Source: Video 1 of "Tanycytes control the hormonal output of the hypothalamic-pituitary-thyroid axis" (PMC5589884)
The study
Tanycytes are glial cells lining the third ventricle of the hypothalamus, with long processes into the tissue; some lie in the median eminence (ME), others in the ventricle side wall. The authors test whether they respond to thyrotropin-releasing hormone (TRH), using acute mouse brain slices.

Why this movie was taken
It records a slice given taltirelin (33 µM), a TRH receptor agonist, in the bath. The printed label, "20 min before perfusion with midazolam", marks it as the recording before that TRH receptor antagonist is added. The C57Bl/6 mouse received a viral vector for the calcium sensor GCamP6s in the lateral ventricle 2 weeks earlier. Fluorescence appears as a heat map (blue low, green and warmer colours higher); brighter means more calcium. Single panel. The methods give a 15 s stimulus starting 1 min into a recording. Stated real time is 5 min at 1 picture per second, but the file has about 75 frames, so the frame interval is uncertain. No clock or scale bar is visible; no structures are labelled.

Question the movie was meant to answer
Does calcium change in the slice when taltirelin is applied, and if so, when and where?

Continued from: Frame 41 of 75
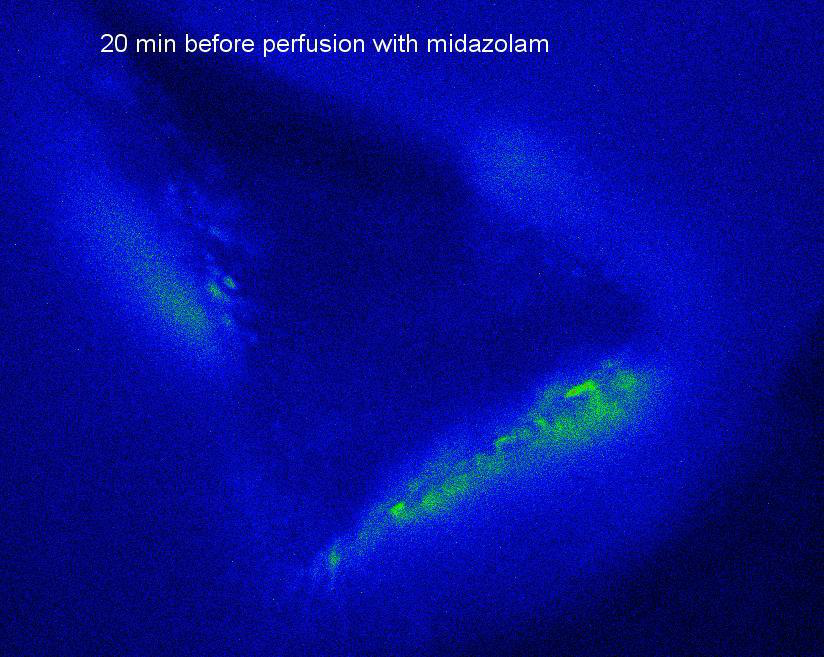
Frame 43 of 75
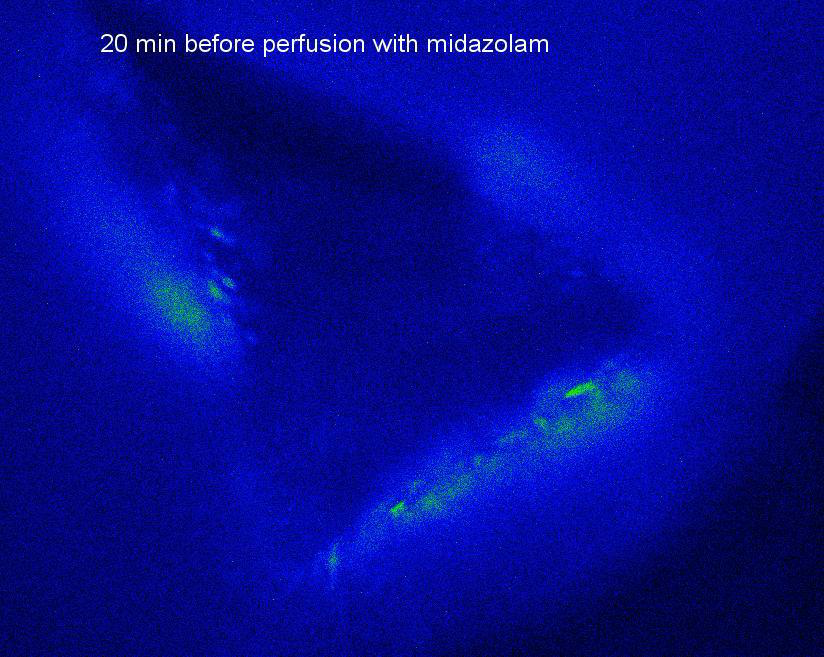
The median eminence tanycytes keep clearing calcium, with most of the lining falling at both steps. The broad segment near the side-wall corner and the middle stretch lose much of their remaining signal while the cells stay in place, so pumps are probably still outpacing a dwindling IP3 drive. The floor remains above rest.

The curved arm is now splitting in behaviour: the limb joining it to the lining fades, but a short core in its outer part falls only slightly. A compact body toward the fibre-bearing end also persists, though it shrinks. Dense sensor alone should not stop a proportional fall, so slower local clearance, calcium buffering by abundant GCaMP6s, or sensor saturation could contribute.

On the side wall, the glow retreats toward its original patch, further weakening a late taltirelin response. One edge cell farther along the wall flares at frame 43 while the body below its bright neighbours dims, again suggesting local activity.

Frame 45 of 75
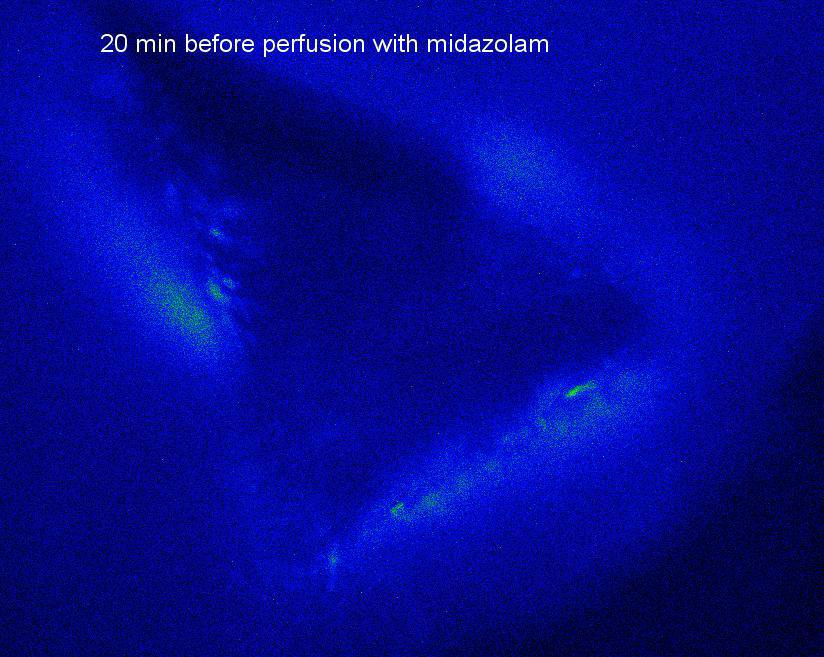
The median eminence tanycytes are nearing the end of their calcium transient, about 24 frames after it began (roughly 1.5 min if the file spans 5 min). The broad segment near the side-wall corner and the middle stretch fall at both steps to a faint band, while the side-wall patch, little changed, now matches or outshines most of the floor. That restores much of the pre-drug pattern, as expected if taltirelin is washing out or its receptors are desensitising, so that IP3 falls and pumps win.

The two holdouts are now following. The outer segment of the curved arm thins while keeping a bright core, and the compact body toward the fibre-bearing end shrinks and dims. A delayed fall fits slower local clearance or GCaMP6s coming out of saturation, and makes calcium held permanently high there less likely.

Beside the side-wall patch, the edge cell that flared at frame 43 dims while its neighbours fade less, again without following the floor closely.

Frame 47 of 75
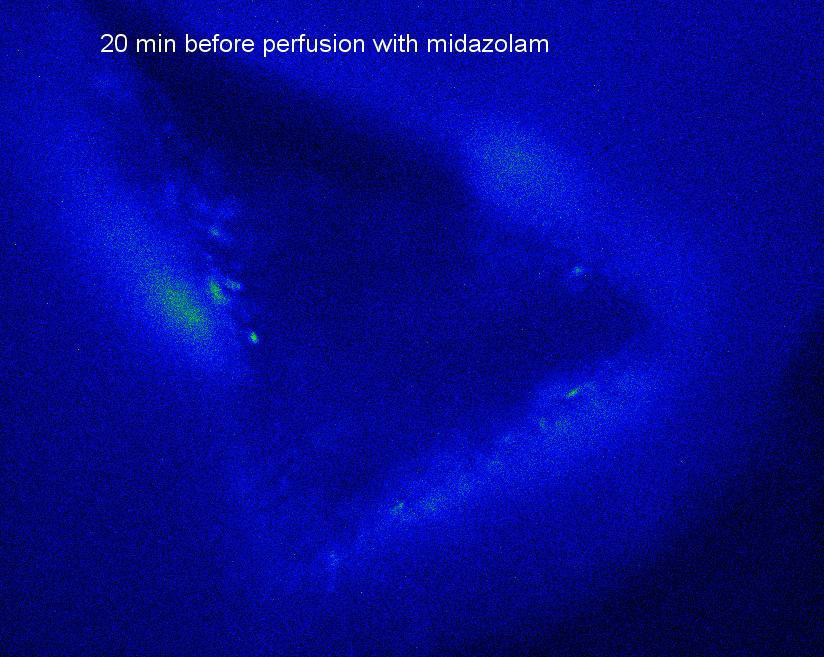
The median eminence tanycytes have nearly cleared their calcium load, with the remaining signal still falling at both steps. The broad segment near the side-wall corner and the middle stretch sink to a faint, fairly even band, only modestly above rest. The two holdouts keep following: the outer segment of the curved arm shrinks to a short core, and the compact body toward the fibre-bearing end dims. Their late fall strengthens the case for slow local clearance or GCaMP6s leaving saturation, as pumps refill the stores and IP3 drive probably fades.

The edge cells of the side walls remain active on their own schedule. Beside the brighter patch, a small spot at the outer end of the neighbouring pair flashes at frame 46, then a separate small body nearer the floor flashes at frame 47, just as a spot on the opposite wall brightens. Spontaneous transients resembling those before the drug are plausible, but bodies moving into focus could look the same. Neither patch changes much, so this flicker is not a delayed wall-wide taltirelin response.

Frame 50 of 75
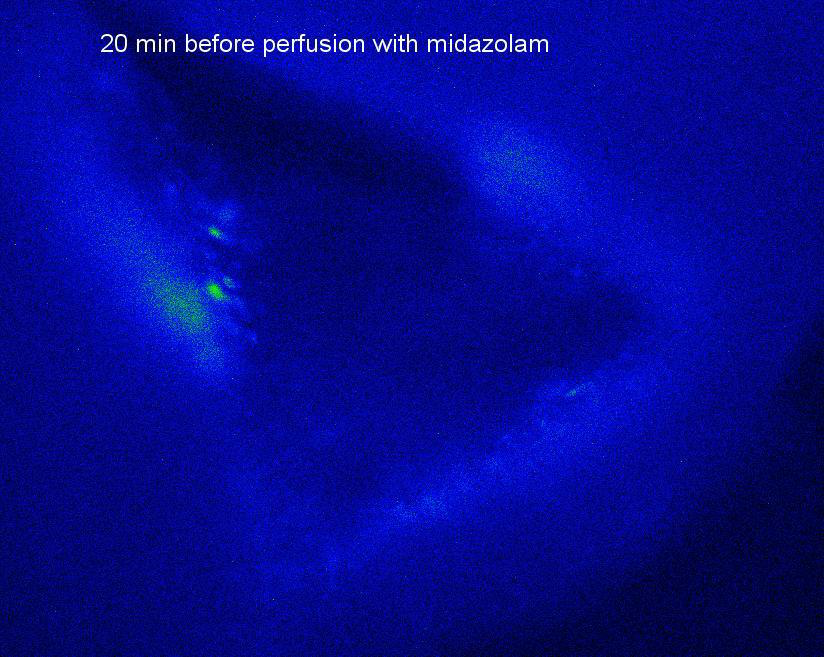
The median eminence tanycytes have almost finished clearing calcium. The lining sinks to a smooth, faint band by frame 50, with only small steps between frames, as expected when pumping slows as calcium approaches rest. The compact body toward the fibre-bearing end nears its neighbours' level by frame 49, and the curved arm keeps only a dim streak, its core still about 30% of the way up to its peak. The steady recovery of these holdouts makes permanently loaded or dying cells unlikely.

Activity now centres on the brighter side wall. The edge cell farther from the floor flares at frame 48 and dims slightly by 50, the body nearer the floor fades, and one of the paired cells flares strongly at frame 50. These cells keep their positions but change in opposite directions, which favours separate calcium transients over a common focus shift.

At the floor-facing end of the patch, a small lobe of glow appears at frame 49 and persists at 50, perhaps an out-of-focus wall cell raising its calcium. It is too local and late to credit to taltirelin.

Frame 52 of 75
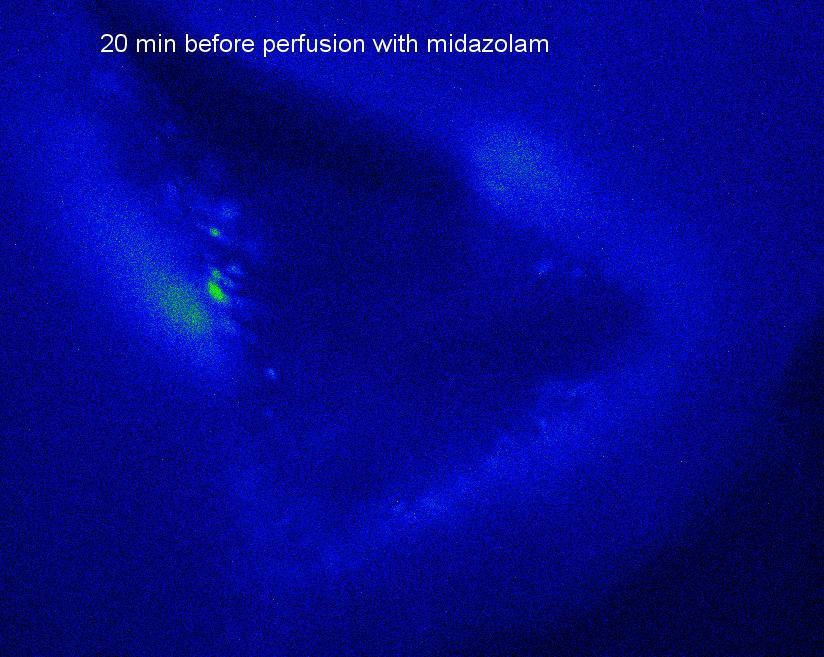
The last holdout of the taltirelin response, the curved arm near the side-wall corner, now drops to the level of its neighbours: its bright streak weakens at frame 51 and is nearly gone by 52. The rest of the median eminence lining changes little, so most tanycytes are probably close to resting calcium, with pumping slow as release and removal come back into balance.

The brighter side wall stays active. The paired cell that flared at frame 50 remains bright through 52, about 8 s if the file spans 5 min, so repeated or prolonged calcium release is more likely than one brief transient. A small companion beside it brightens from frame 51, while the edge cell farther from the floor dims slightly. Isolated spots nearer the floor and on the opposite wall appear only at frame 52 and could be single-cell transients or drifting bodies.

The patch's floor-facing lobe blends back into the surrounding glow after about two frames. A brief calcium transient in one out-of-focus wall cell would do this, though a passing focus change would too.

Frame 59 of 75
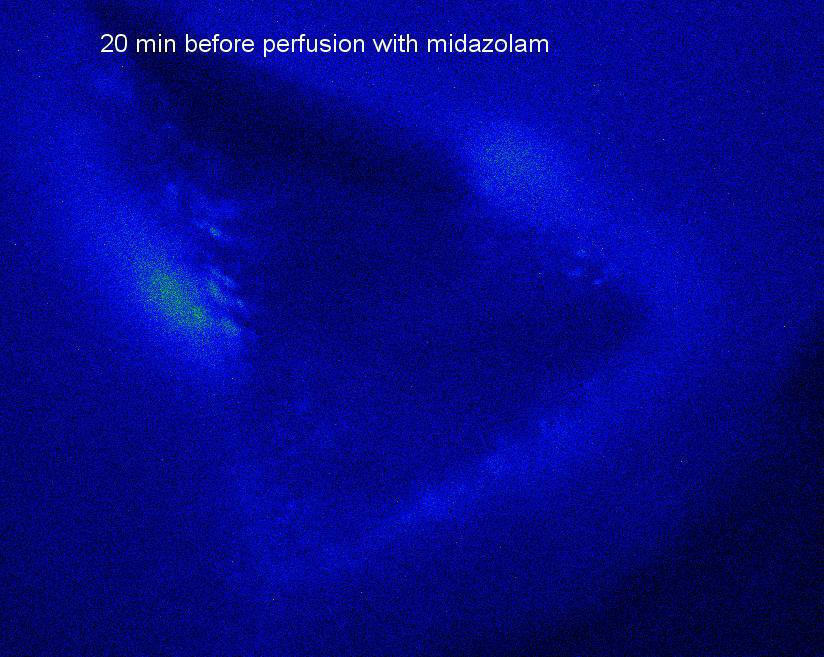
The median eminence tanycytes have essentially completed their calcium transient, and no second wave follows. The curved arm, which kept a faint outline after frame 52, disappears into the lining by about frame 57, while the rest of the floor stays a dim, nearly steady band. One rise and a slow recovery, without repeated oscillations, fits a brief agonist pulse whose IP3 drive has ended, though desensitised receptors or incompletely refilled stores could also keep the cells quiet.

Side-wall edge cells remain active. The strongly flaring paired cell fades gradually from frame 53, and a body at the patch's floor-facing end brightens around frame 58, then dims. On the opposite wall, small bodies at fixed positions peak in turn, around frames 54, 55 and 57 to 58, favouring separate calcium transients. By contrast, the spot nearer the floor vanishes after frame 53 as a blurred body appears in the cavity, so drifting material is plausible there.

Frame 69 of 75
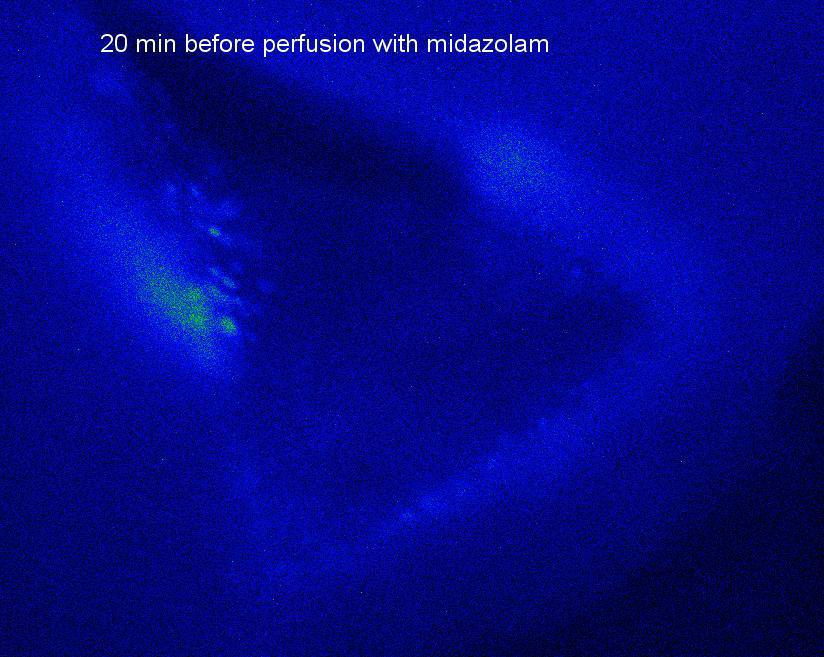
The median eminence tanycytes stay at rest, with the floor a faint, stable band, so the taltirelin response still ends as a single transient. The brighter side wall becomes busier instead. Its edge cells flare in a loose order: two beside the patch around frames 60 to 62, others nearby at frames 65 and 66, then at frame 67 a strong flash in the floor-facing body and a brief one in the cell farthest from the floor. The floor-facing body is still bright at frame 69 while most others fade.

The patch itself changes little. Its core brightens by only a few percent at frames 65 to 66 and then settles, no more than it fluctuated earlier, and its floor-facing end is slightly raised alongside the flaring body there. A local rise in a few wall cells is possible, but not a wall-wide response. Several bodies bright together at frame 67 also allow a slight focus shift or, if these are ciliated ependymal cells, jostling by beating cilia. With the floor quiet and similar flicker before the drug, a delayed taltirelin effect is unlikely, though not excluded.

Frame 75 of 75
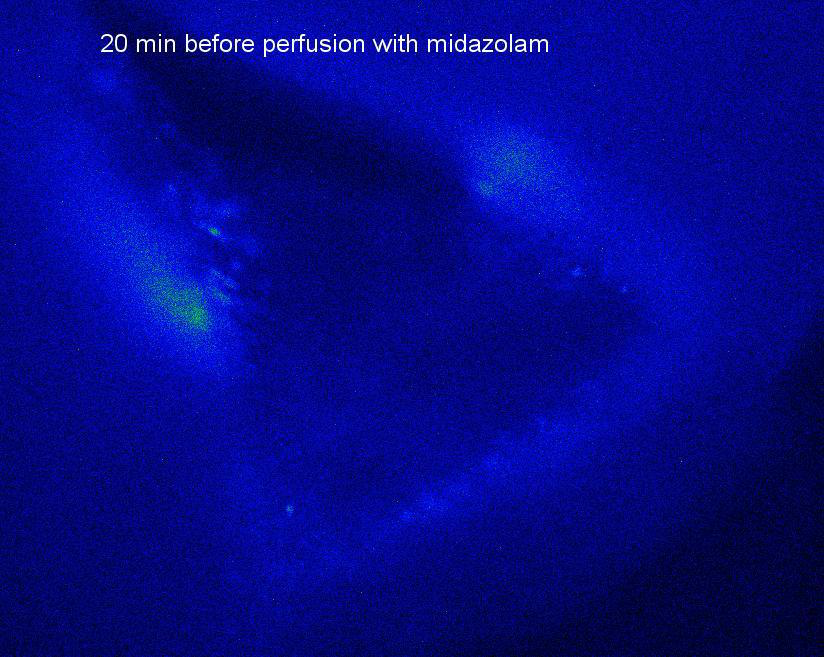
The median eminence tanycytes stay at rest to the end of the recording, so the floor shows one calcium rise after taltirelin and a return to baseline, with no second wave.

The remaining activity is in scattered edge cells. The floor-facing body beside the brighter side-wall patch fades by frame 70, while a cell farther along that wall flares around frames 70 to 71. On the opposite wall, a cell at the edge of the dimmer patch then brightens, peaks around frames 71 to 72 and fades by 75. It holds its position while its neighbours barely change, which favours a single-cell transient, perhaps spontaneous store release, over a focus shift. A tiny spot where the brighter wall approaches the floor also peaks at frame 71 but stays partly bright to the end; a settled particle or a longer transient could do this, and a faint blurred body in the cavity at frame 73 keeps debris plausible.

The movie therefore supports a delayed, regional response to taltirelin. Direct TRH receptor–Gq signalling in tanycytes remains probable rather than shown; the antagonist recording should test receptor dependence.

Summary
Median eminence tanycytes line the third ventricle floor and send processes toward portal capillaries, where TRH is released; other work finds TRH-R1 in these cells (PMC6603095). GCaMP6s shows how their calcium responds to taltirelin. Times assume 4 s per frame, which fits the drug label's appearance at frame 16 (about 60 s); it stays for five frames, near the stated 15 s.

At rest (frames 1–20, to about 80 s), the probable floor is dim and only scattered side-wall edge cells flicker. At frame 21, calcium rises along most of the floor as the label ends, with fibres visible at one end. By frame 23 the band is almost continuous. The ventricle-facing margin follows about two to three frames behind the deeper row. The fibre-bearing end peaks at frames 25–26 and the rest at about 28–29 (1.8–1.9 min). Recovery starts at both ends of the floor (half gone by frames 32–36) and is half complete elsewhere by 40–42, nearing rest by frames 50–57 (about 3.3–3.8 min). No second wave follows. TRH receptors, Gq and IP3-driven store release probably produce the rise, and calcium pumps the recovery, but the movie shows neither mechanism. The side walls do not share this strong transient; their small changes are mostly no larger than the glow that spreads across the field, and edge cells flicker throughout.

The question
Yes: calcium signal rises strongly in the probable median eminence tanycytes, five frames (about 20 s) after the drug label appears. Onset is at frame 21, near-complete recruitment at 23, peak by 28–29, and return close to baseline by 50–57. The side-wall patches show no matching rise, and edge-cell flares precede the drug, so the response is regional.

The paper's companion recordings, apparently of the same slice, add a test this movie lacks. Under midazolam, taltirelin raises the floor by only about a tenth as much, a few frames later and mainly in a few cells. After washout the response returns with the same onset and nearly the same size. This reversible block argues against a bath-exchange or focus artefact and supports receptor dependence, with limits: midazolam also acts on GABA-A receptors, the display scale differs under it, there is no vehicle control, and it is one slice. Cell identity still rests on position and shape, so a direct tanycyte response is likely rather than proven.

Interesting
First, a stalked body and a curved arm on the cavity side become the brightest structures, but they recover differently. The stalk falls with the lining, while the arm's core reaches half recovery about four frames later and is still about 30% up at frame 50. The arm could be an apical protrusion, or a cell, with slow calcium clearance; moderate confidence, because sensor buffering or saturation could look similar. The bright core at the same place also responds under midazolam. Membrane-labelled tanycytes, confocal imaging and a lower-affinity sensor would test this.

Second, the response starts in the deeper row of the lining and reaches the ventricle-facing margin roughly 8–12 s later, with the same order after washout, while spread along the floor takes only about one frame. This may reflect drug arriving from the tissue side, receptor position or cell-to-cell signalling, or slight bulging of the lining; moderate confidence in the order, low in the cause. Faster imaging with a structural label, and gap-junction, ATP-receptor or action-potential block, would separate these.

Third, side-wall edge cells flare at different times before and after the drug, often in place. Spontaneous calcium transients are likely for some, but focus shifts, cilia or debris may explain others. Drug-free recordings with a calcium-insensitive reference fluorophore, store depletion and cell-type markers would separate these.

